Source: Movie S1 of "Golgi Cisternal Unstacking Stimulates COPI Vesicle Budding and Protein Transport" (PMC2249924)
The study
The authors change the stacking state of Golgi cisternae, using the stacking protein GRASP65 as a tool, and test what this does to vesicle formation and to protein transport to the cell surface.

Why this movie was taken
It illustrates the live transport assay in interphase normal rat kidney (NRK) cells, before it is used on cells with altered Golgi stacking. Cells were microinjected with a plasmid encoding the plasma membrane protein CD8 plus Texas-Red dextran (red), which marks injected cells. After 45 min, Alexa 488-labelled antibody against the luminal domain of CD8 (green) was added to the medium with cycloheximide; it reports CD8 exposed at the cell surface. The assay was also run with a transport-inhibiting peptide (N73) or a control peptide; the legend mentions no peptide for this movie, so that is unsure. Fluorescence time-lapse at 37°C, one image every 2 min over 70 min. The first frame is the red dextran image; the green series appears to follow it. No clock or scale bar is visible in the frames shown.

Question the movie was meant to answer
How does the surface CD8 antibody signal behave over time in the injected cells, and where is it seen?

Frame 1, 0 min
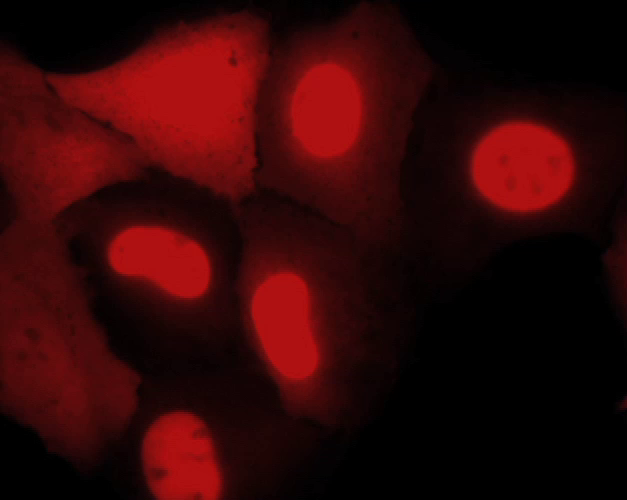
These NRK cells are being turned into reporters of their own secretory pathway. CD8 plasmid delivered to the nucleus is transcribed, and the mRNA is translated at the ER. CD8 is inserted into the ER membrane, then carried by vesicles through the Golgi stack to the plasma membrane, where its luminal domain faces the medium. Antibody in the medium should bind only CD8 that has arrived there, while cycloheximide stops new synthesis, so later gains should mostly reflect delivery of CD8 already made. In the wider study, the rate of that delivery tests how cisternal stacking affects transport.

This frame shows only the injection marker and says nothing yet about CD8. Five cells hold dextran almost entirely in smooth-edged nuclei, consistent with nuclear injection and an intact envelope that retains the dextran, as expected in interphase. Dark patches inside some nuclei are probably nucleoli excluding it. Several neighbours, including the bright cell at the top of the cluster, carry dextran through the cytoplasm, probably because the needle delivered there or the nucleus leaked. Those cells may have received less plasmid in the nucleus and could express CD8 poorly, so dextran identifies injected cells but does not guarantee expression. The cells lie spread and in contact, with no rounded mitotic cell evident.

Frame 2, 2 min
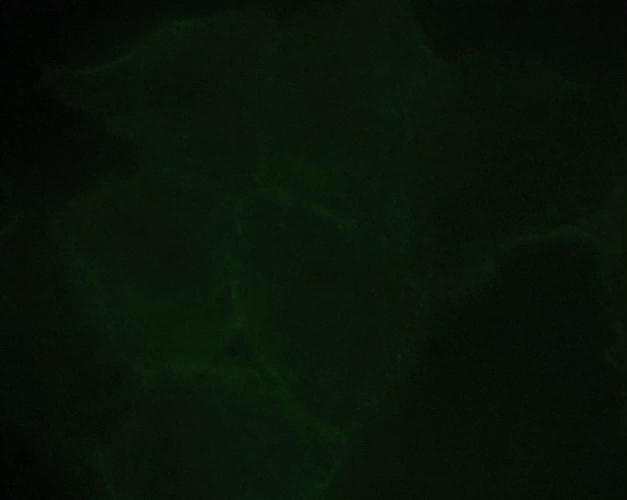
The first CD8 antibody image suggests that little CD8 has reached the cell surface so far. It replaces the dextran image, so the difference between the frames is a change of marker, and this is effectively the assay's starting point.

The faint signal follows the contacts between the central cells and some free margins, including those of the right-hand cell. Plasma membrane would look brightest there, because the membrane is seen edge-on and two cells' membranes lie side by side. The weaker haze over the cell bodies may be antibody on the upper and lower surfaces, mixed with autofluorescence and weak non-specific binding, so this frame alone cannot prove CD8 delivery. Most CD8 is probably still in the ER and Golgi, where antibody in the medium cannot reach it in intact cells.

The dextran-filled cells already differ. The upper-left one is about as faint as its neighbours, but the one lying between it and the left-central cell is as dark as the cell-free area. That second cell holds dextran yet shows no surface CD8 so far, which makes it a useful low-signal neighbour for judging non-specific binding.

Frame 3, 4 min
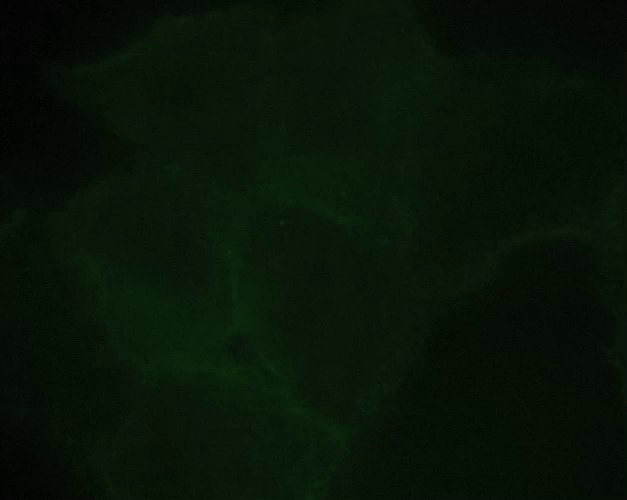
CD8 exposure may already be creeping up in these two minutes, though only slightly. The contacts around the central cell carry roughly a tenth more antibody and look more continuous, especially around the small gap where three cells meet, and the bright half of the left-central cell gains a little too, while the cell-free area does not brighten. The right-hand cell's body and free edge do not change. A gain this small could be the first CD8 delivered since the antibody arrived, but antibody still binding CD8 that was already on the surface would look the same, so it does not measure transport alone.

The gap itself stays darker than the membranes around it. This suggests that free antibody in the medium adds little light, and it favours cell-associated signal at the contacts over antibody simply pooled between cells. It does not show that the binding is specific to CD8.

The cells keep their outlines and contacts. A tiny spot over the central cell is slightly clearer than before, but it could be an antibody clump or an endosome, and one spot cannot show that internalization has begun.

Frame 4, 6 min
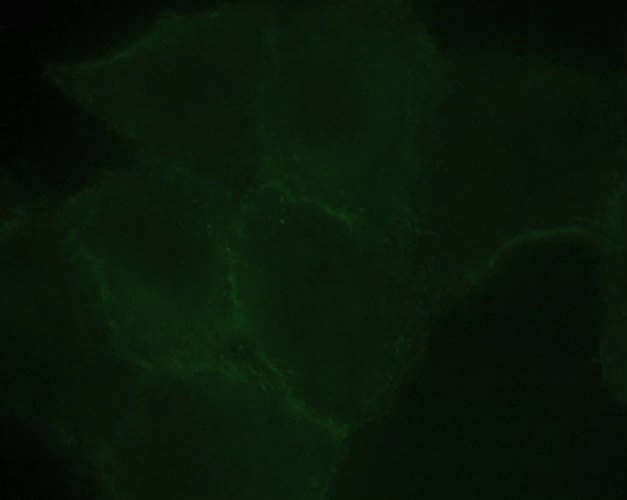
More CD8 antibody is now held at the cell surface: this is the first rise seen over nearly the whole cluster. The contacts around the central cell and the free margins of the upper-left and right-hand cells strengthen by about a third, and the cell bodies by about a tenth to a fifth, while the cell-free area hardly changes, so antibody building up in the medium does not explain it. Gain at edges and bodies together fits CD8 arriving over much of the plasma membrane, probably in Golgi-derived carriers that fuse and let CD8 spread laterally. Antibody still binding CD8 already exposed could contribute just as well this early. The edges are slightly crisper, so a small focus change may exaggerate their part of the gain.

The dextran-filled cell beside the left-central cell stays as dark as the cell-free area. Its neighbours' gain is therefore unlikely to be antibody sticking to any cell it meets.

The contacts look slightly beaded, perhaps from small membrane folds or CD8 clusters. The spot over the central cell persists and is sharper, but its location on or inside the cell remains unresolved. No bright perinuclear signal appears, as expected if antibody cannot reach CD8 still in the Golgi.

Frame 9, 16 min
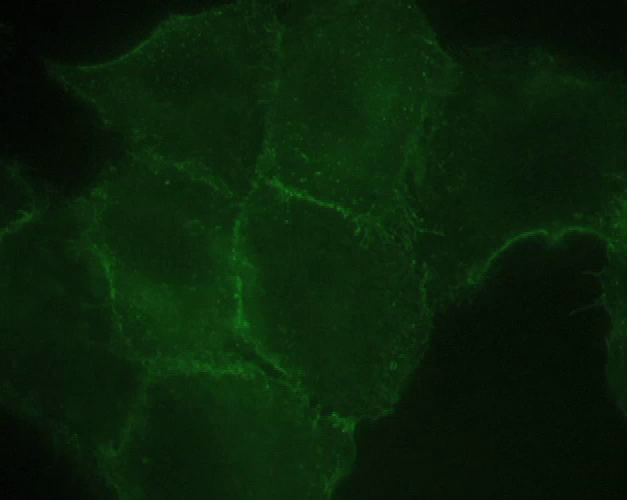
The cells are steadily exposing more CD8 at their surface, and the gain spans every cell but one. Antibody signal climbs along contacts, free margins and cell bodies alike, while the open area stays dark. The dextran-filled cell beside the left-central cell remains no brighter than the cell-free area, so antibody does not simply stick to any cell in its reach. A sustained rise fits continued Golgi-to-surface delivery of CD8 made before cycloheximide, although slow antibody binding could still contribute. The sudden crispness at 16 min is mostly focus, because total signal keeps its earlier pace.

The three-cell gap narrows as labelled membrane moves across it. The slit that runs on from it, between the central and lower cells, stays dark between two labelled edges, which supports membrane-bound antibody.

CD8 antibody also outlines fine projections, at the right end of the central cell's upper contact and along the far-right cell's free edge. These are probably filopodia or retraction fibres, which CD8 could reach by lateral diffusion.

Small spots now dot the upper cells. They could be microvilli, antibody-clustered CD8 or early endosomes. The broad haze in the left-central cell is too diffuse to identify as Golgi; out-of-focus surface membrane is likelier.

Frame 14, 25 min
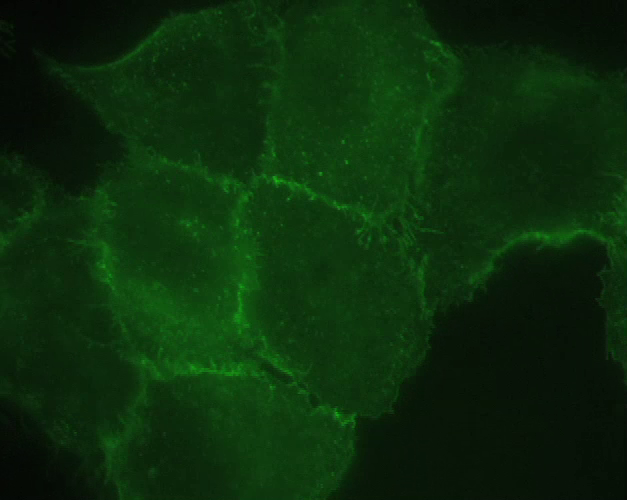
The cells keep adding antibody-accessible CD8 to their surface. The signal rises gradually from frame to frame, with no burst, at contacts and over cell bodies together. That fits many small carriers fusing across the plasma membrane and CD8 diffusing to upper and lower surfaces. The open area and slit stay comparatively dark, so free antibody explains little of the gain. The dextran-filled cell beside the left-central cell only just emerges above background by 25 min. Non-specific binding therefore seems to add little, although that cell was injected and is not a true negative control.

The membrane itself is moving. The contact between the left-central and central cells changes from a thin line to a broader, fringed band, probably as small protrusions overlap, though focus may contribute. The far-right cell loses its long fine projections, which probably retracted. A second small dark pocket now sits beyond the slit, with labelled membrane between them.

A group of spots strengthens in the left-central cell from about 19 min, just beside the notch of its kidney-shaped nucleus as dextran outlined it at the start. That is where recycling endosomes and the Golgi often gather, so CD8 and antibody taken up together are plausible, but CD8-rich folds on the upper surface would look the same without depth.

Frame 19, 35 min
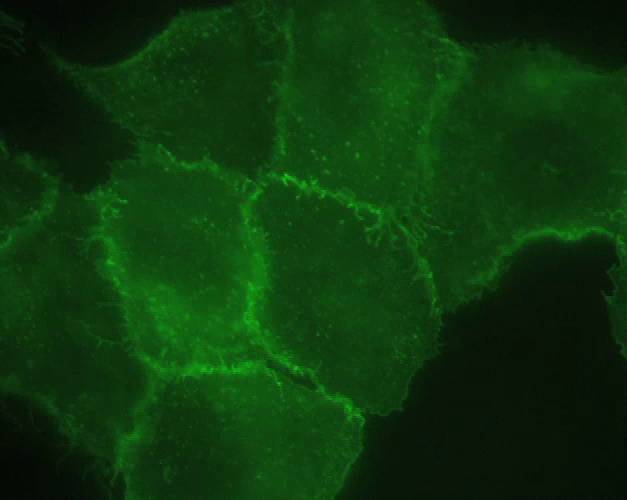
The cells are still delivering CD8 to the surface, with no plateau yet, so the pool made before cycloheximide is probably not exhausted. The antibody signal rises in small steps in every cell. The left-central and right-hand cells gain most, close to 30% in these ten minutes, against 20–25% over the central, lower and upper cells. The left-central cell's contacts thicken into nearly continuous bands. These differences are modest and could partly reflect cell thickness. The dextran-filled cell beside it is now visible above background but has under a third of its signal, which fits cells exposing different amounts of CD8 and is hard to explain by uniform non-specific binding.

The left-central cell's bright lower half has a fine grain around 31 min, when focus is sharper, suggesting microvilli or folds that pack extra membrane into the light path. It is too broad to identify as Golgi, which the antibody should not reach from outside anyway.

The spots at this cell's nuclear notch lose contrast after 27 min but do not disappear. They show no progressive accumulation here, although focus could hide some. Fine projections at the contacts keep changing shape, while the slit and its neighbouring pocket join into one dark opening between labelled membranes.

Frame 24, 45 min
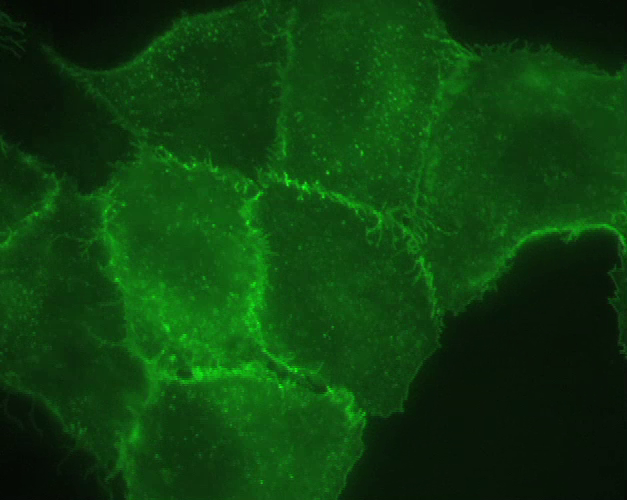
The cells continue to gain antibody-accessible CD8 without a clear plateau, so delivery of the pre-made pool probably continues this late. The signal pauses at 37 min, then rises through 45 min. The right-hand, left-central and lower cells gain about a fifth, while the central and upper cells gain roughly half to two-thirds as much. The dextran-filled cell beside the left-central cell keeps rising from its very low start. Sharper focus at the end probably exaggerates the late step at spots and contacts.

In the left-central cell, the bright lower half resolves into dense grains beside a dimmer zone that matches the nucleus seen with dextran. Microvilli or CD8 clusters on the surface could produce the grains, but so could early endosomes. The separate group of spots at the nuclear notch persists, so some internalization remains plausible. Spots also stand out more in the upper cells.

The contacts are being remodelled. A small dark pocket appears by 43 min where the left-central cell meets the lower cell, and enlarges slightly by 45 min, probably as their membranes separate locally, though a vacuole is possible. The slit does not stay uniformly open: labelled membrane narrows and partly bridges it, leaving separate dark pockets.

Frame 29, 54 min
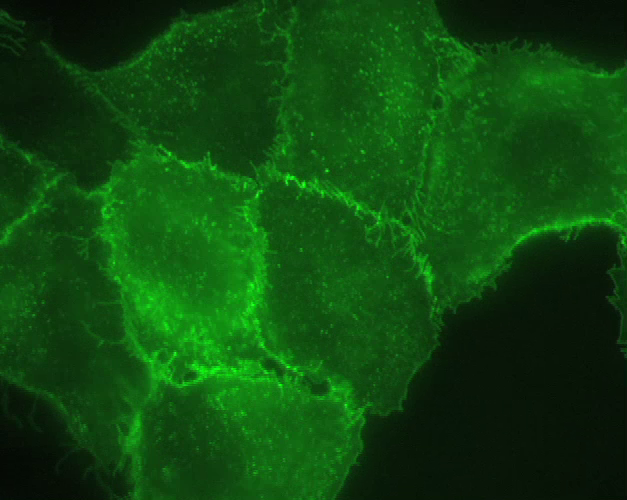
The cells are still adding antibody-accessible CD8 late in the assay, but unevenly. The left-central, right-hand and lower cells each gain about a fifth over these nine minutes, in steps at 47 and 51–52 min, while the central and upper cells gain only about a tenth. The pre-made CD8 pool therefore probably still feeds the surface strongly in some cells and less in others, although slow antibody binding could contribute.

In the left-central and right-hand cells, signal surrounds a dimmer rounded zone that matches the nucleus. Its contrast holds steady here, so label is rising over the nucleus and around it together. Membrane over a raised nucleus may lie out of focus, but internalized antibody or autofluorescence in the surrounding cytoplasm would give the same pattern. The lower-half grains remain broad and scattered. The smaller group of spots at the left-central cell's nuclear notch stands out slightly more than at 45 min, which is where early or recycling endosomes could gather, but surface folds are not excluded.

Labelled membrane fingers span the corner beside the small pocket, and the slit's pockets become rounder. A similar gap opens between the upper-middle and right-hand cells by 52–54 min. The contacts are probably separating locally while protrusions keep the neighbours linked.

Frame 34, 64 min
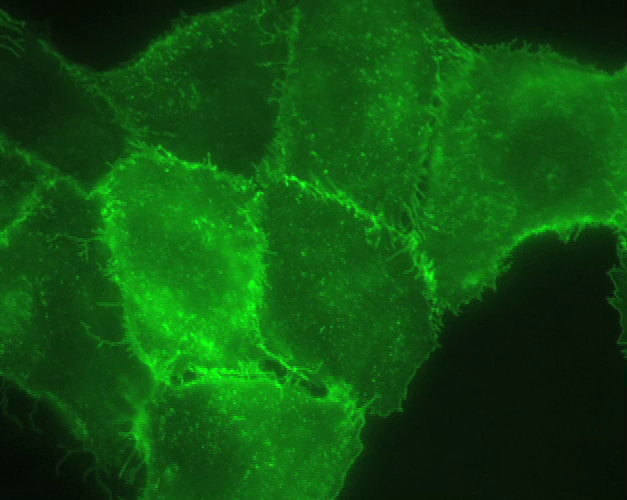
CD8 exposure still rises, most in three cells: the right-hand and left-central cells gain about 15–20% and the lower cell slightly less, nearly all of it by 60 min. The upper and central cells gain under a tenth, so delivery may be slowing there, perhaps as smaller pre-made CD8 pools run down. At 62 min nearly every cell dips by a few per cent together and then recovers, which fits a change in illumination or focus better than CD8 leaving the surface. The right-hand cell's free edge brightens to about 60 min and then dims by about a tenth as focus softens, so this is not evidence of CD8 loss either.

In the left-central cell, the zone over the nucleus brightens in step with its surroundings and stays dimmer than them. Surface CD8 above the nucleus, or blurred light from around it, could explain this. The group of spots at the nuclear notch becomes denser by 60–64 min. That position fits endosomes holding internalized CD8 and antibody, though the spots could still be surface folds.

The small pocket widens around 58–60 min, then narrows, so these contacts open and close rather than separating steadily. Labelled fingers still bridge the slit, probably keeping the neighbours attached.

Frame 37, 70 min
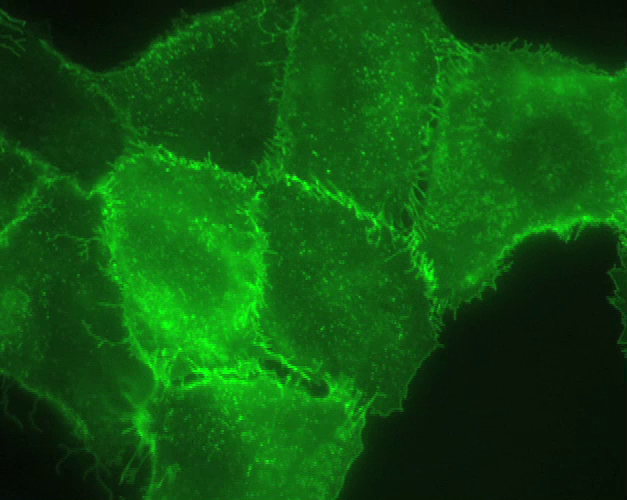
The cells have diverged in how they finish. The left-central and right-hand cells go on gaining surface CD8 to 68 min, by nearly a tenth, and end about 5–7% above their 64 min level, whereas the upper-middle, upper-left and lower-left cells are almost flat. In the last frame every cell drops a little together, as at 62 min, so that final dip is probably illumination or focus. Delivery is probably slowing where the signal has flattened, perhaps as the pre-made CD8 runs down, while the left-central and right-hand cells show no clear plateau.

The left-central cell remains strongest, the lower and right-hand cells are intermediate, and the central cell is weaker. The dextran-filled cells are weakest of all. Over the whole series, CD8 antibody rises gradually at contacts, free margins, fine projections and cell bodies, as expected for mainly surface exposure. The nuclear zone of the left-central cell stays dimmer than its surroundings, and bright spots still cluster at the nuclear notch, so some internalization remains possible.

Labelled fingers still bridge the slit, and dark pockets between the upper-middle and right-hand cells become more distinct, so the neighbours stay linked while their contacts keep remodelling.

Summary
NRK cells injected with plasmid make CD8 at the ER and send it through the Golgi in carriers that fuse with the plasma membrane. Antibody in the medium should bind CD8 once its luminal domain is exposed, while cycloheximide limits the cells to CD8 already made. Dextran at 0 min lies mostly in the nuclei of five cells and throughout others. Little antibody marks the cells at 2–4 min. By 6 min contacts, free margins and cell bodies of nearly all cells carry clearly more, and by 16 min fine projections are outlined too. CD8 exposure then rises without a burst, but at different paces: the upper, central and lower-left cells slow to half their early rate or less by the last quarter, while the left-central and right-hand cells keep rising to 68 min. Delivery is probably slowing in the first group as the pre-made pool runs down, though bleaching could contribute. One dextran-filled cell stays at background until about 23 min and rises late. Slow antibody binding may contribute to the rise, and small dips shared by all cells (62 and 70 min) are probably optical. Meanwhile the cells remodel their contacts, with pockets opening and closing and labelled fingers bridging them.

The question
Surface CD8 antibody signal starts faint and rises gradually over the 70 min, without a burst. It is brightest at contacts and free margins, but the cell bodies rise with them from 6 min, and projections show by 16 min. It ends strongest in the left-central cell, and whether it flattens depends on the cell. The dark cell-free area argues against free antibody causing the gain, and the injected neighbour that stays dark for over 20 min argues against much non-specific binding. The movie answers clearly where signal appears and that it rises, but only partly how CD8 behaves: binding kinetics and some internalization remain possible, no clearly uninjected cell serves as a control, and the peptide condition is unknown. It cannot show any effect of Golgi stacking.

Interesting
1. All five cells with nuclear dextran end brighter over their bodies than the three measured cells filled with dextran, one of which shows no CD8 until about 23 min. Plasmid reaching the nucleus may set CD8 expression, but the left-central and central cells, both nuclear, also differ about twofold. In the paper's other movie, cells with cytoplasmic dextran do label, so dextran position alone does not decide expression. The difference is clear, the cause moderately likely. Test: measure total and surface CD8 per cell against dextran, with uninjected controls.

2. In the left-central cell a group of spots appears by about 19 min at the notch of the kidney-shaped nucleus and is still there at 70 min. This is a usual place for recycling endosomes, so antibody and CD8 may be taken up together; cross-linking antibodies can drive uptake of another surface receptor, HER2 [PMC9974993]. Surface folds are the alternative, and I am unsure which. Test: acid-strip surface antibody, image by confocal with an endosome marker, and compare Fab fragments with whole antibody.

3. Neighbouring cells open pockets at their contacts yet stay bridged by labelled membrane (a second pocket by the slit from about 18 min, more from 43 min). Protrusions may preserve adhesion during remodelling. The gaps are clear, their adhesive role speculative. Test: image cadherin and actin live, then inhibit Arp2/3 or formins, with antibody-free controls.

